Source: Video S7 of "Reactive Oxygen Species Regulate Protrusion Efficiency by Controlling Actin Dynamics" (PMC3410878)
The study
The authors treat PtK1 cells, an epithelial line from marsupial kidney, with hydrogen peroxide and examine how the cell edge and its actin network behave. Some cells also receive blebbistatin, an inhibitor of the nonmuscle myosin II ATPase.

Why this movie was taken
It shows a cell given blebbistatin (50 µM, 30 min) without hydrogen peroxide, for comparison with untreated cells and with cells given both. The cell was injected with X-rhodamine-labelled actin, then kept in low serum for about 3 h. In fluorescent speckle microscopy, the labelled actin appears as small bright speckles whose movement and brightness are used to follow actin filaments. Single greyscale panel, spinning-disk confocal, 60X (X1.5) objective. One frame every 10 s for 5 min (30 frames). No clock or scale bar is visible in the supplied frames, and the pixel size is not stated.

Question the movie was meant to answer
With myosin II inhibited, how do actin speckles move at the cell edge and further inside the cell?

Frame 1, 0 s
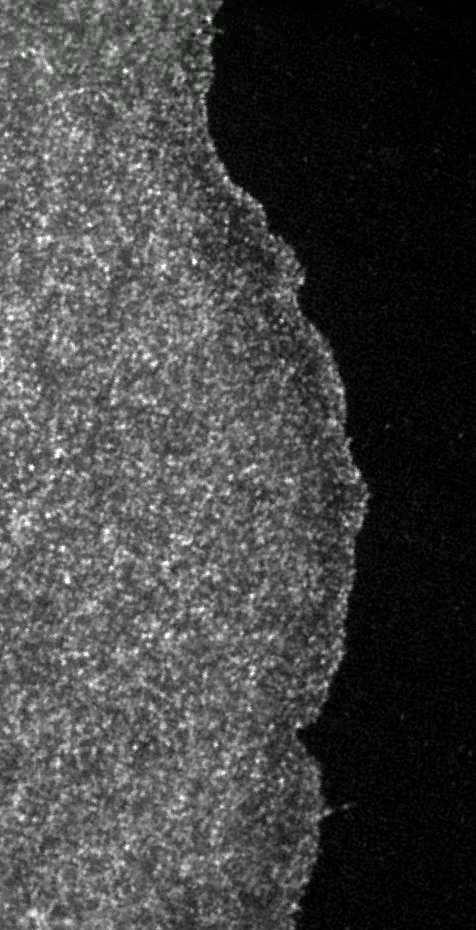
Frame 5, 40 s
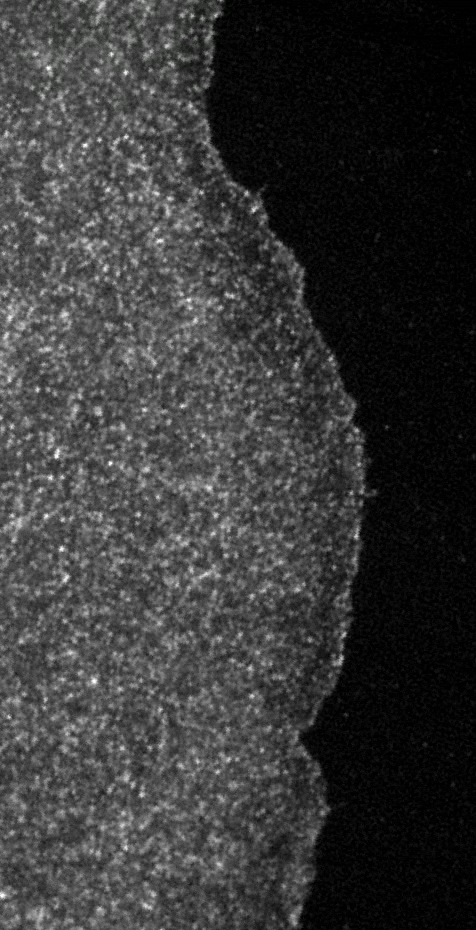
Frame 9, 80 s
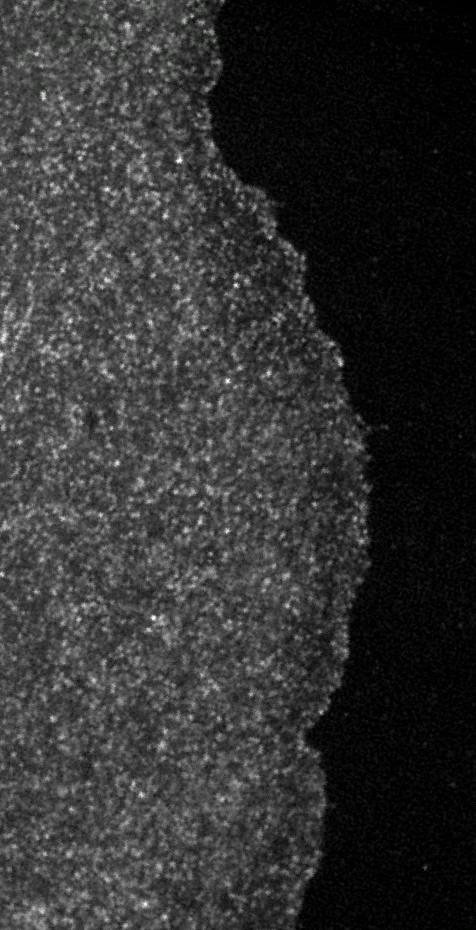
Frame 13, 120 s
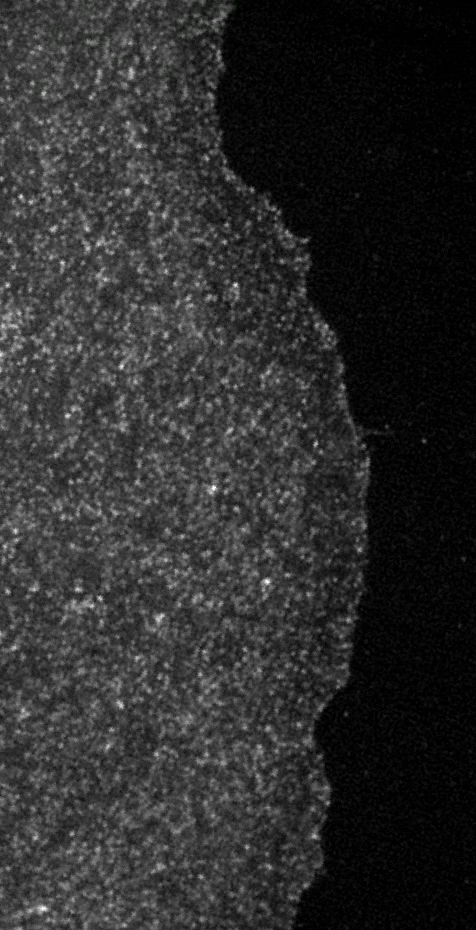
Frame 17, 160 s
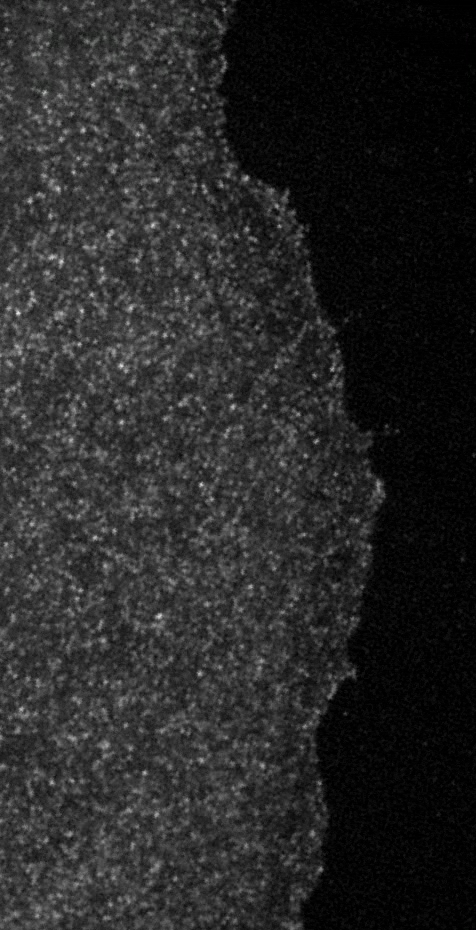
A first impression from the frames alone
Rim flow ends abruptly against an almost still interior when myosin II is inhibited. In the frames, rim speckles slide inward by about half a speckle width per 10 s, and the motion falls off within four to six speckle widths of the margin. Further in, drift is less than a tenth of the rim speed (earlier notes). Edge flow driven by assembly without myosin II is established; the steepness of the stop is not explained by the background. Inference: rim filaments disassemble at this line, or an adhesion-anchored inner network stops them. If filaments were not removed there, density should pile up. Instead the zone behind the rim is often sparse, which favours disassembly.

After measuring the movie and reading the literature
Edge actin flow stops within two micrometres
In the two myosin II-inhibited cells filmed, actin flowing back from the cell edge slows to almost nothing within about two micrometres, and its measured flux falls by two thirds or more instead of piling up, as expected for the self-dismantling actin band already known at the front of such cells.

At the front of a migrating epithelial cell, actin assembles against the membrane and slides inward. Does this motion stop sharply without myosin II activity, and is that because filaments are dismantled there?

What could not be tested comes first: cause. Cofilin and adhesions were not imaged, sampling is 10 s, and there is one cell per condition.

The observation holds in 2 of 2 blebbistatin cells and is absent in 2 of 2 cells with active myosin II. In Video S7, speckles move 1.84±0.09 px per frame near the rim, about 0.4 speckle widths. Speed halves by about 14 px, roughly 1 µm (scale inferred), and is 0.15-0.2 px per frame from about 36 px inward, in 5 of 5 margin segments. Stage drift supplies about 0.045 px per frame of that. The decline is graded over about 19 px, so 'abrupt' means within 1.5 µm.

The interpretation is partly right. In the frame of the advancing edge, actin flux falls to 33% across the step in S7 and 21% in S8. Without loss, density would rise 2.4- and 3.5-fold; it falls to 0.79 and 0.74. In the control, flux grows by 42%; with peroxide alone it is flat. High-contrast speckles persist one frame in 50% of cases in the S7 band versus 78% inside, with no such deficit beyond 9 px in the control. Simulated uniform death gives no drop.

Several measurements go against the first reading. Survival is lowest where speckles still move fast and recovers through the deceleration zone, so the loss is not at a stopping line. Backward survival is equally low, so births are also raised or tracking is worse there; survival shows rapid turnover, and only the mass balance shows net loss. Velocity scatter could mimic part of the drop, and the control has a milder deficit at its edge. Uniform turnover also avoided pile-up in simulation, so sparseness alone proves little. Disassembly and anchoring are not alternatives: loss explains the missing pile-up, while slowing needs drag. Some S8 streaks curve and slow.

None of this is surprising. The source paper reports 1.1 and 0.16 µm/min under blebbistatin and plots the thin fast rim and its width in Fig. 8, without a turnover map for blebbistatin. PMC2535565 describes the same abrupt boundary, set by adhesions; PMC3022574 cites a known net depolymerization peak 1-2 µm from the edge. What remains is a modest quantitative addition from two cells.

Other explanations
(a) Adhesion-anchored inner network halts the flow. For: nascent adhesions set the fast/slow boundary in fibroblasts (PMC2535565); some S8 kymograph streaks curve and slow, not vanish (by eye, not counted). Against as sole cause: no pile-up in 2 of 2 cells. About 0.6 as contributor, 0.1 alone. Untestable here.
(b) Ordinary uniform turnover with reduced assembly, not enhanced death. For: no pile-up in the uniform-death simulation; births also look high in the band. Against: contrast-matched survival drop. About 0.2.
(c) Tracking failure. Velocity scatter of 1.3 px lowered simulated survival to about 0.45 versus 0.60; 0.8 px scatter and two overlapping networks gave no drop at 9-24 px. The S7 drop is larger (0.29 versus 0.48) and persists with a 3-px radius, but scatter may explain part. The mass balance does not track single speckles, though it takes the correlation-peak speed as the mean.
(d) Stage drift, bleaching, focus: drift is 0.045 px/frame against a 1.7 px/frame step; below 0.02 for the step.
(e) Material leaving the confocal slice: thickness not measured; about 0.05.

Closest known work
PMC3410878 (source, opened): same step, same cell type and drug; no turnover for blebbistatin found.
Nearest outside paper, PMC2535565 (opened): abrupt fast-to-slow flow boundary in fibroblasts; rhodamine-actin in REF-52 flows at 0.8 µm/min in the lamellipodium and 0.06 in the lamellum, close to the values here; adhesions set the boundary; Rho-kinase inhibition slows only the lamella. Differs: other cells, no mass balance; warns that speckle tracking can underestimate transfer at the boundary.
PMC3022574 (opened): model reproducing a net depolymerization peak 1-2 µm from the edge, credited to Ponti et al. 2004 in epithelial cells (that paper not opened). Same place and sign as here; no blebbistatin data in the passages read.
PMC3726642 (opened, one passage): adhesions stabilize near the lamellipodial base.
PMC3281045 and PMC2652108 (abstracts only): actin turnover in growth cones and lamellipodia.
Left as new: only the size and position of the flux loss in two blebbistatin cells.

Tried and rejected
Tracker nulls: uniform death (no false drop); velocity scatter (1.3 px mimics part) and two networks (no drop at 9-24 px). Contrast matching and early/late split. Search radius 2 versus 3 px and forward versus backward linking (backward survival is also low). Lags of 1-3 frames. A possible speed minimum near 40 px in S7 and S8 was dropped: within bootstrap error in S7. Bands within 5 px of the edge were not interpreted.

